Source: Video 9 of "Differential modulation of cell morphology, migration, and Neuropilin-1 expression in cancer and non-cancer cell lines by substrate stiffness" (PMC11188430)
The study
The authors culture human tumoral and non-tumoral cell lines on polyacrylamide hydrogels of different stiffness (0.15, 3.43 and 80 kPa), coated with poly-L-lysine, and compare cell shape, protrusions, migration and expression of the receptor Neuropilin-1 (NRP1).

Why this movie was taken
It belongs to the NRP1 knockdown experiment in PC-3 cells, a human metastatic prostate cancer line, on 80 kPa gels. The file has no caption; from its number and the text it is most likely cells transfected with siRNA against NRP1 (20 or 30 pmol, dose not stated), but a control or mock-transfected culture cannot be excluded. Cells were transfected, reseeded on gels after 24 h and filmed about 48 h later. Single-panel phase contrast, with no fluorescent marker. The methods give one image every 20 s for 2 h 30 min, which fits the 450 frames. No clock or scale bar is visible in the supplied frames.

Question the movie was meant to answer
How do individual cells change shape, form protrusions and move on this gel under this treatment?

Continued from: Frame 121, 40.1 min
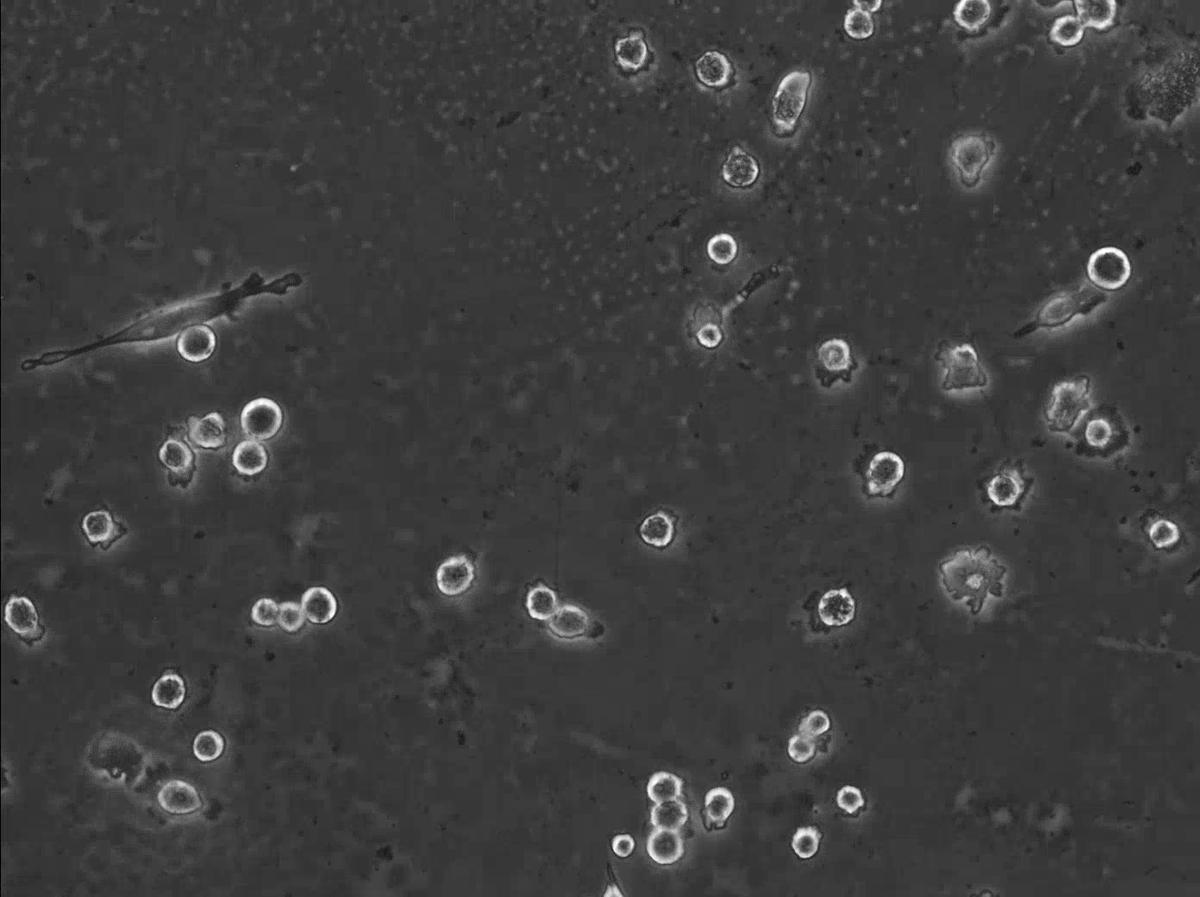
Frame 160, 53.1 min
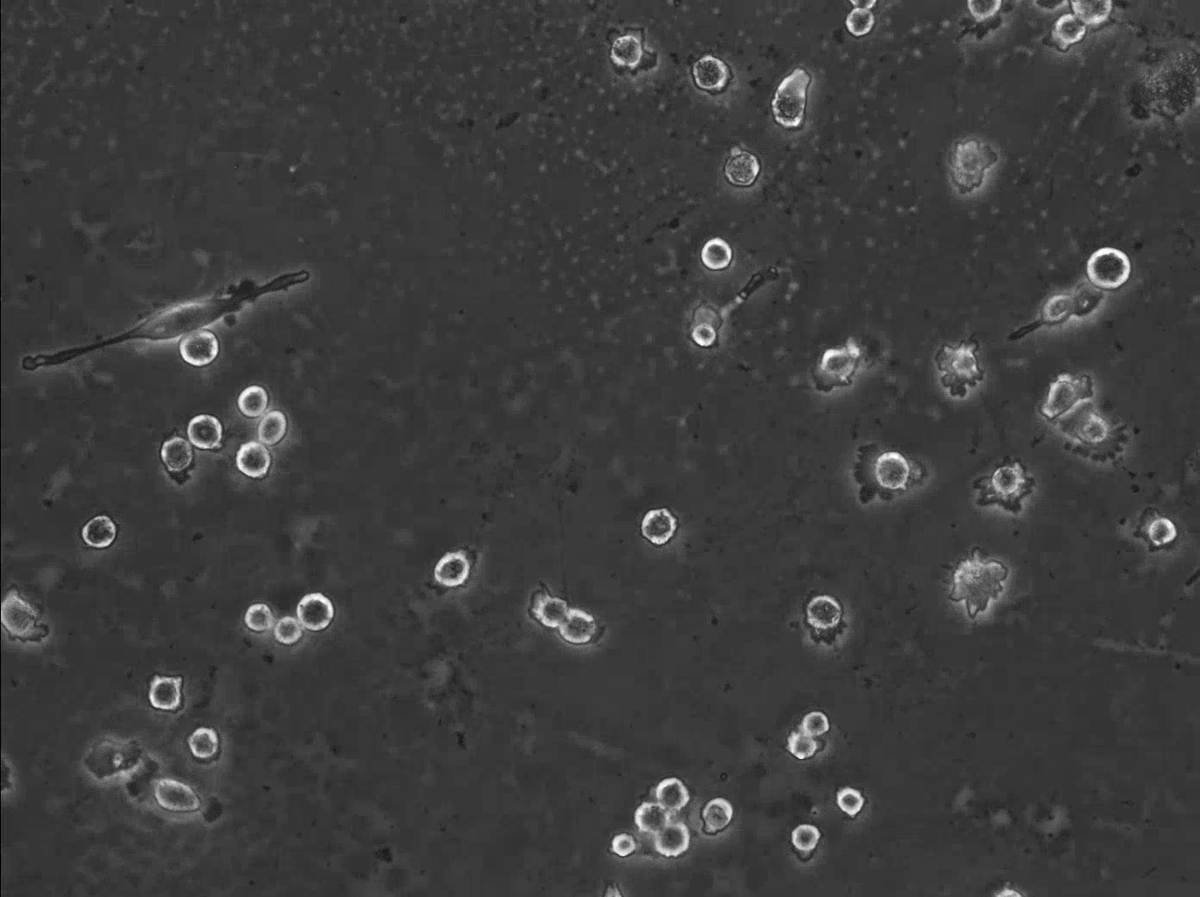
A cell divides in this interval. The large sphere in the left cluster is still single at 42.1 min, starts to elongate at about 42.8 min, is pinched into two lobes by 44.1 min and forms two similar, smaller round cells by about 48 min. This speed and symmetry fit cytokinesis, in which an actomyosin ring constricts the equator. The mother was already a large sphere when filming began and, apart from being deformed against its neighbour, stayed one for more than 40 min. Its roundness was therefore probably mitotic rather than a loss of grip seen here. In other cells, mitosis weakens grip on matrix but strengthens adhesion to neighbours [PMC10104879], which could explain its earlier pressing against the smaller cell. Both daughters are still round at 53.1 min.

The small cell left of that cluster opens a broad fan by 46.8 min, then collapses to a sphere between 48.8 and 53.1 min, repeating its earlier cycle of protrusion without lasting anchorage. On the right, the lower disc contracts into a thicker, spiky body while two nearby cells widen their skirts. The lower-left flat patch keeps changing shape beside its neighbour, favouring a live, respread cell over lysis. The largest spindle compacts its body but keeps both anchors, consistent with sustained tension.

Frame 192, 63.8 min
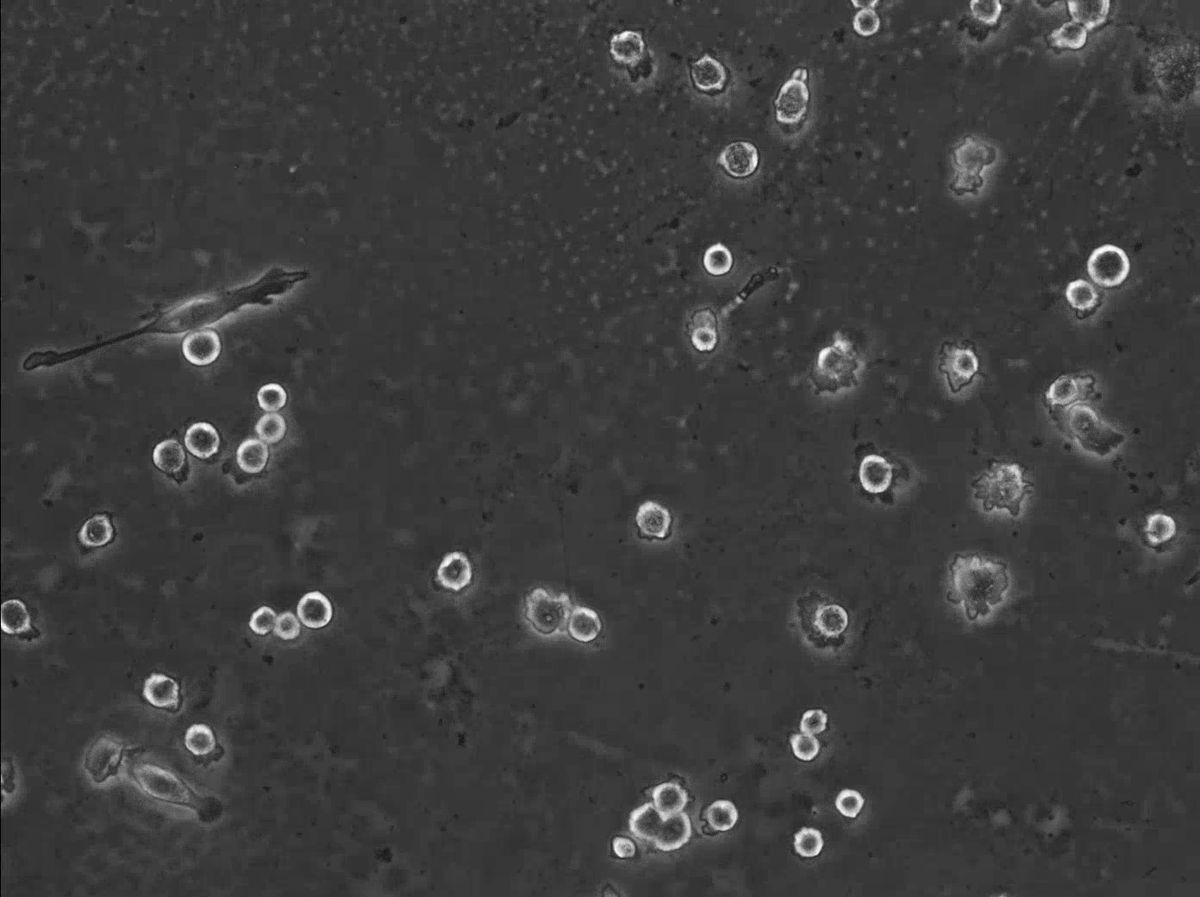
Contraction and spreading now swap between neighbouring cells, so the controls probably act within each cell rather than across the population. The upper-right spindle is still stretched at 54.8 min, but by 56.8 min it has lost its tail and is compact against the large round cell, where it stays: another quick adhesion release followed by recoil. Below it, the spiky flat cell gathers a refractile body to one side between 58.5 and 60.1 min while keeping a thin skirt, which suggests contraction with part of its adhesion intact. The skirted round cell to its lower right, above the large disc, does the opposite, flattening its raised body by about 58.5 min into a broad, ragged cell.

In the central touching pair, only the left cell flattens and ruffles. The first division's daughters both stay round and touching. The lower-left oblong cell stretches into a spindle ending in a pad, so rounded cells can rebuild an axis. The largest spindle broadens its forked tip into a ruffled lamella late on, renewing protrusion without losing either anchor.

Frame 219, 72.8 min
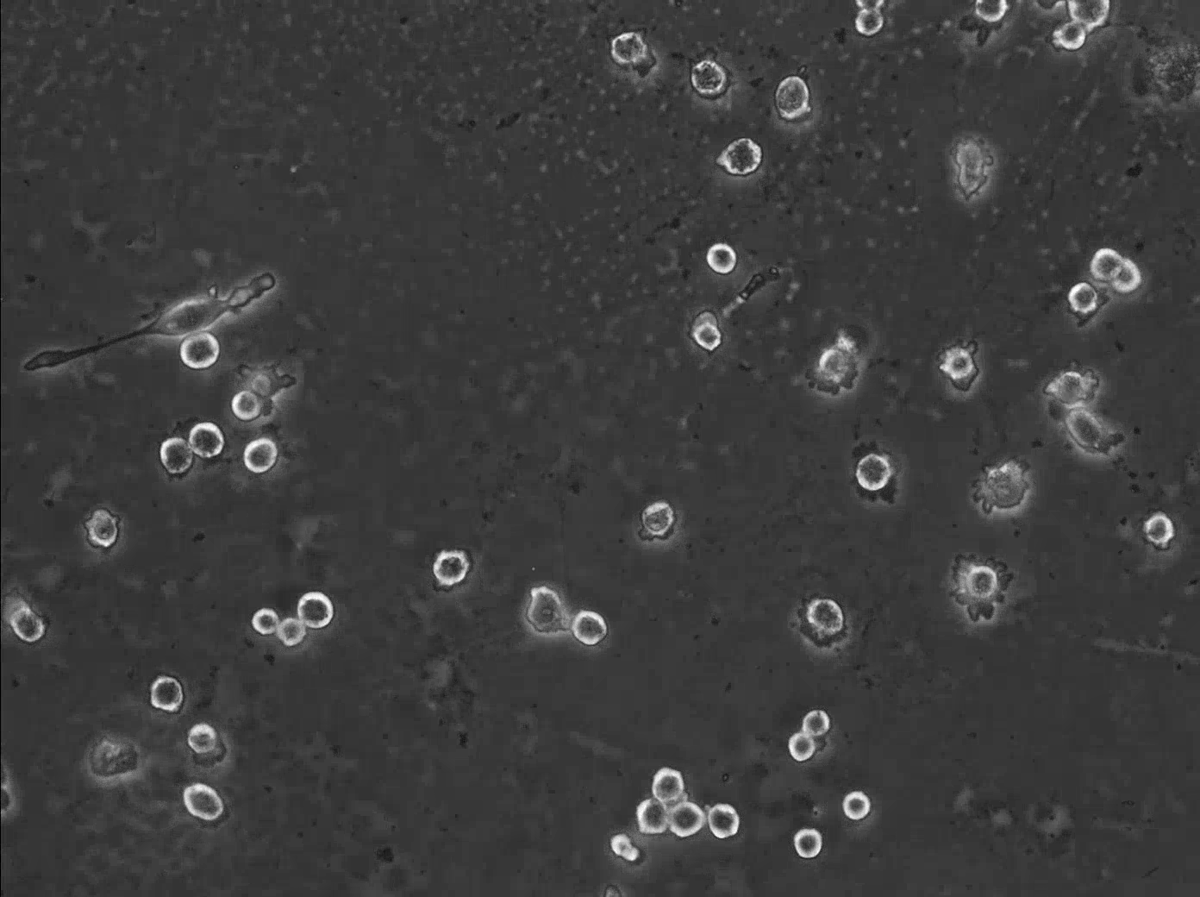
A second cell divides: the large sphere on the right, beside the compacted former spindle, is still round at 69.8 min, elongates by 71.5 min and is pinched into two similar lobes by 72.8 min. This fits anaphase elongation followed by actomyosin ring constriction. The mother has been round and among the largest spheres since filming began, so its long-held roundness was probably mitotic, at least lately.

Meanwhile, the first division's daughters regain grip unequally. They slip off their lower neighbour by about 65 min; from about 66 min, some 22 min after cleavage, the upper daughter pushes out a thin skirt, loses its refractile body by 68 min and is a lobed lamella by 72.8 min. Its sister stays round. Actin-driven spreading can thus resume at different times in sister cells.

The largest spindle begins to lose its forked end. From about 68 min that tip creeps back toward the body, and between 71.5 and 72.8 min it turns from a thin lamella into a thick, beaded process, as slack membrane and cytoplasm bulge when tension drops. The opposite anchor holds. Such a slow retreat fits piecemeal release better than a snap. The lower-left spindle's axis was also brief: it is a compact oval by 65.5 min, while its neighbour remains flat. The lower-right disc reverses, gathering a raised centre while keeping its skirt.

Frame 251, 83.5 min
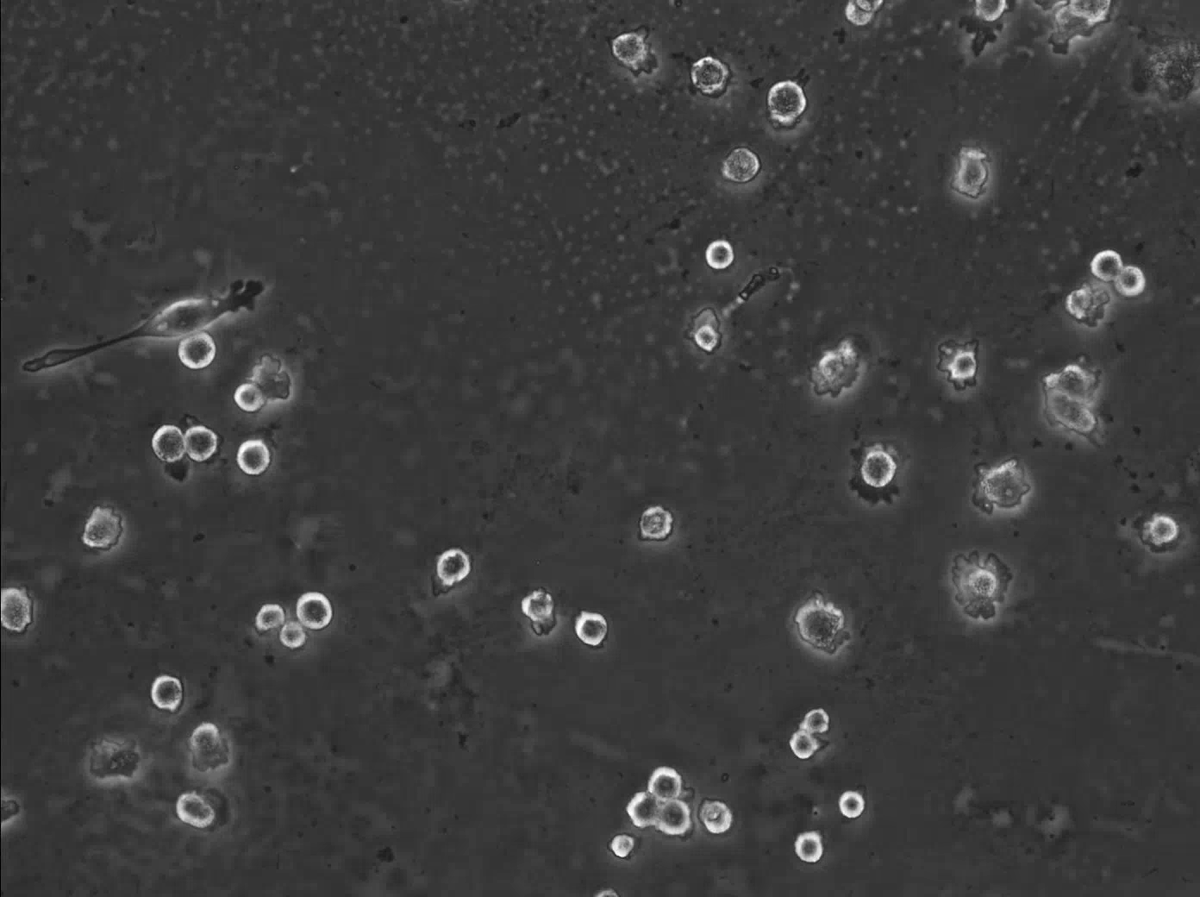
The largest spindle rebuilds the anchor it was losing. Its recoiled, thick process first brightens, then sends out a thin, phase-dark tip by 76.5 min, which is a lobed pad by 78.2 min and persists. Renewed, probably Arp2/3-driven protrusion therefore found grip while the opposite anchor held. The new pad forms close to where the retreat stopped, so the cell stays bipolar but about 15% shorter than before.

The flattened cell of the central pair does the reverse. It narrows and parts from its round neighbour between 76.5 and 78.2 min, and by 83.5 min is a small bright body with a little pad, as contraction with loss of adhesion would produce.

Spreading gains elsewhere: the first division's respreading daughter becomes a thin sheet by about 80 min beside its round sister, the round cell near the lower-left flat patch flattens by 78.2 min, the lower-right skirted cell broadens by about 81.8 min, and a left-cluster round cell grows a dark pad. The second division's daughters are still round and touching, with a clearer boundary between them, so respreading has not begun.

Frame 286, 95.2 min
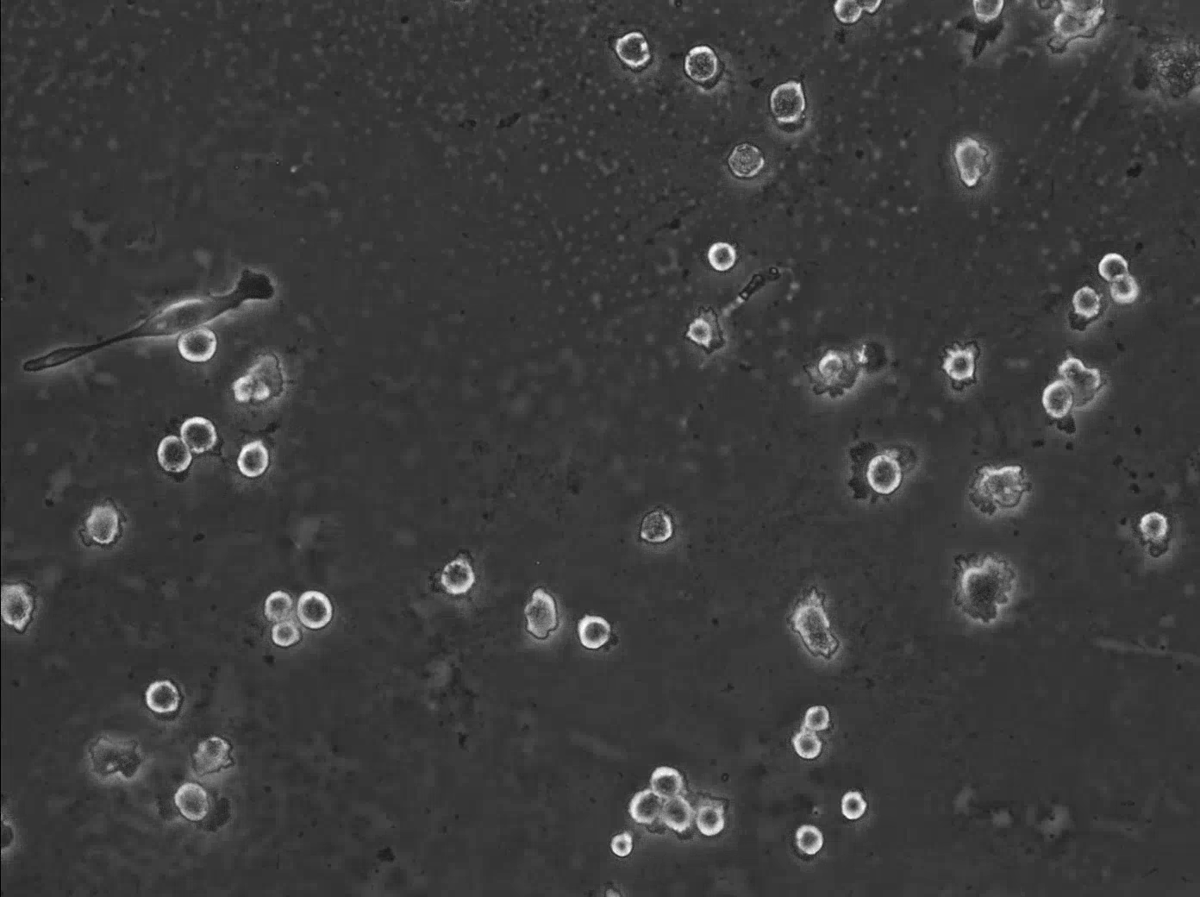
Rounding and flattening still occur side by side, and some cells now gain asymmetry without moving far. The lower-right skirted cell narrows into a wedge by about 89.5 min and is oblong by 95.2 min, as if its flanks contract while its ends hold. The neighbouring disc does the opposite, losing its raised centre by 85.5 min and spreading more evenly.

Along the right side, the former spindle beside the second division's daughters gathers into a sphere with a dark pad by about 89.5 min, and one of the overlapping flat cells below it also rounds. Cortical contraction with partial de-adhesion could explain both; entry into mitosis is possible but unsupported. The daughters stay round and touching more than 20 min after cleavage, pivoting around each other by roughly 40° before about 90 min, so their hold on the gel is weak. In the first division's pair, the round sister shifts onto its flat sister's edge from about 85 min, and by 93 min the two overlap as a lobed clump, so cell–cell contact still holds them together.

The largest spindle's rebuilt lobed tip fuses into a smoother, broader paddle while the opposite anchor holds. Its renewed protrusion has therefore lasted, unlike the short-lived fans of other cells, probably because adhesion has matured there.

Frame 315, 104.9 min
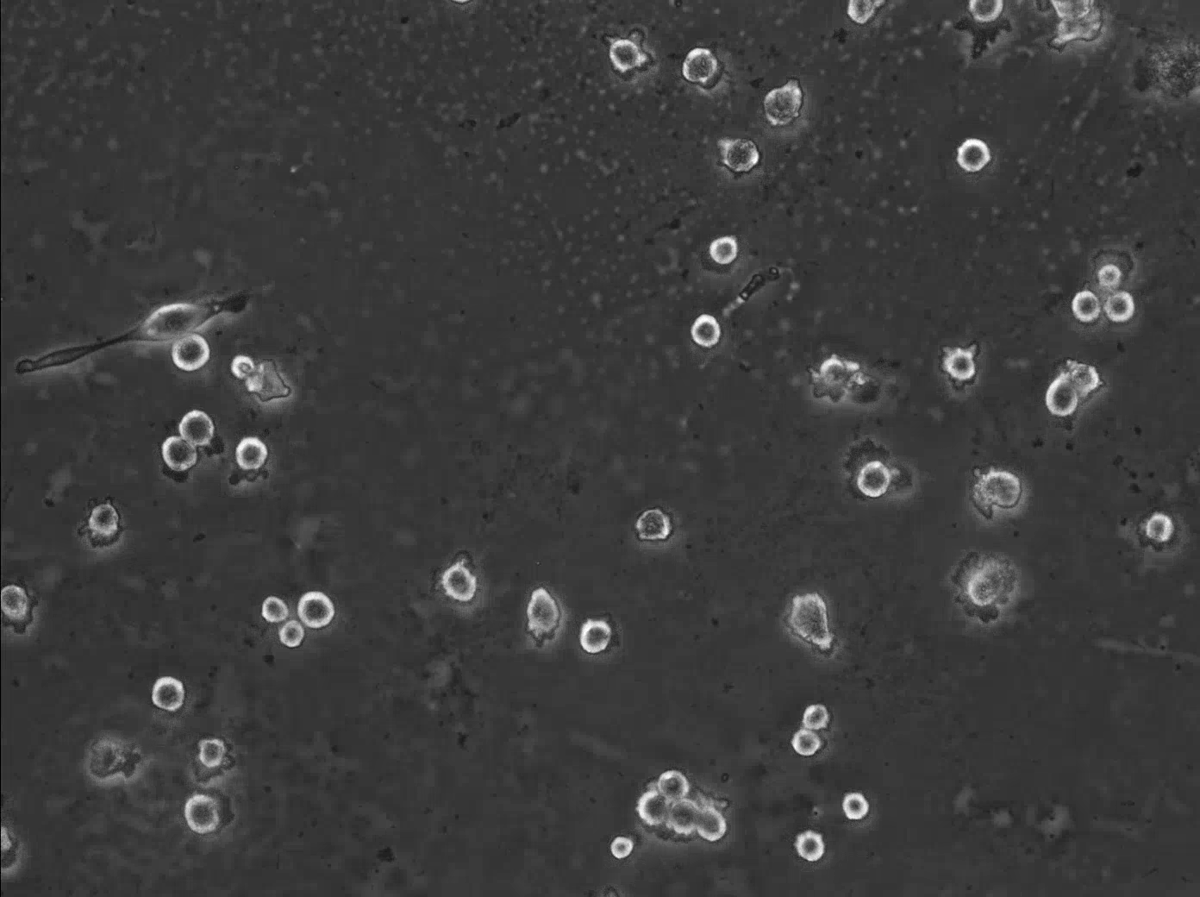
The largest spindle loses grip at its forked end again. Its paddle splits from about 96.5 min, one prong is withdrawn by 100.6 min, and the other thins until its tip snaps back within about 40 s near 103 min, leaving a faint fibre beyond it. The body thickens and the opposite anchor holds. Slow weakening followed by a snap suggests that adhesions let go piecemeal until the rest could no longer bear the actomyosin tension. My suggestion that adhesion had matured there now looks too strong, although a small dark tip is already reforming by 104.9 min, so release is again incomplete.

One daughter of the second division begins to respread: by 103.2 min it has a thin skirt on its free side, about 30 min after cleavage, while its sister stays round. As in the first pair, adhesion and actin-driven protrusion return at different times in sister cells. The neighbouring former spindle withdraws its pad and rounds up, touching both.

The teardrop cell above also rounds into a smooth sphere by 103.2 min, and the cell beside the stationary beaded strand loses its spiky skirt. Rounding alone cannot separate contraction with lost adhesion from mitotic entry.

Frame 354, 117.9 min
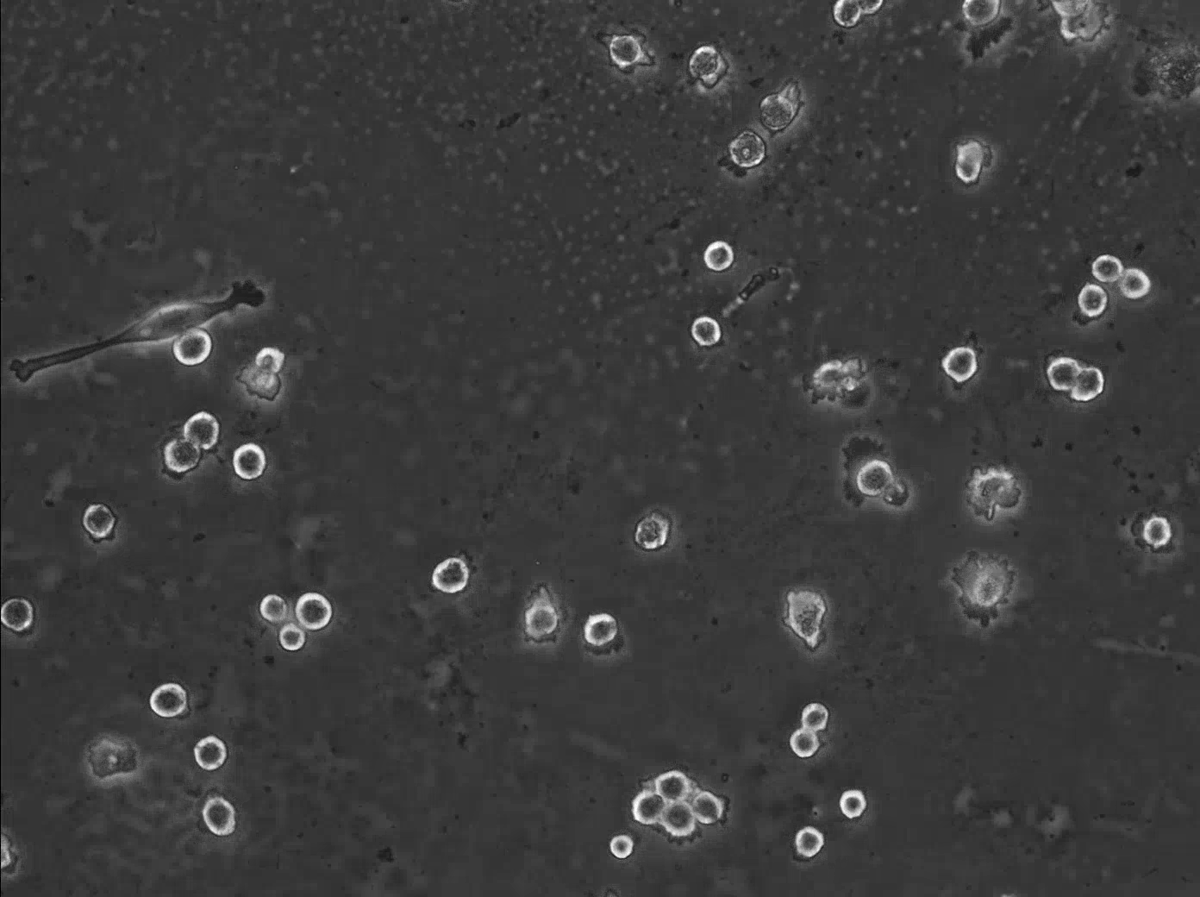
The largest spindle regains its forked anchor a second time. The small dark tip left after the recoil grows by 106.9 min and is a lobed pad by about 109 min that lasts, while the cell body slims again as if restretched. The opposite anchor also flares and reaches further out by about 113 min, so protrusion is renewed at both ends. Actin-driven protrusion evidently finds grip quickly, and the forked anchor cycles between release and rebuilding.

Smaller cells mostly lose spread area. The cell left of the left cluster flattens briefly by 109.2 min, then is a small sphere by 113.6 min; the spiky cell beside the lower-left flat patch rounds over the same minutes. Contraction with de-adhesion could explain both. On the right, the flat partner in the overlapping pair also rounds, so the two spheres there are not new daughters. The second division's respreading daughter has lost its skirt.

The recently rounded upper-right cell respreads from about 113.6 min without dividing, which argues against mitotic entry there. The lower-right disc lowers its raised centre by about 109 min without losing it.

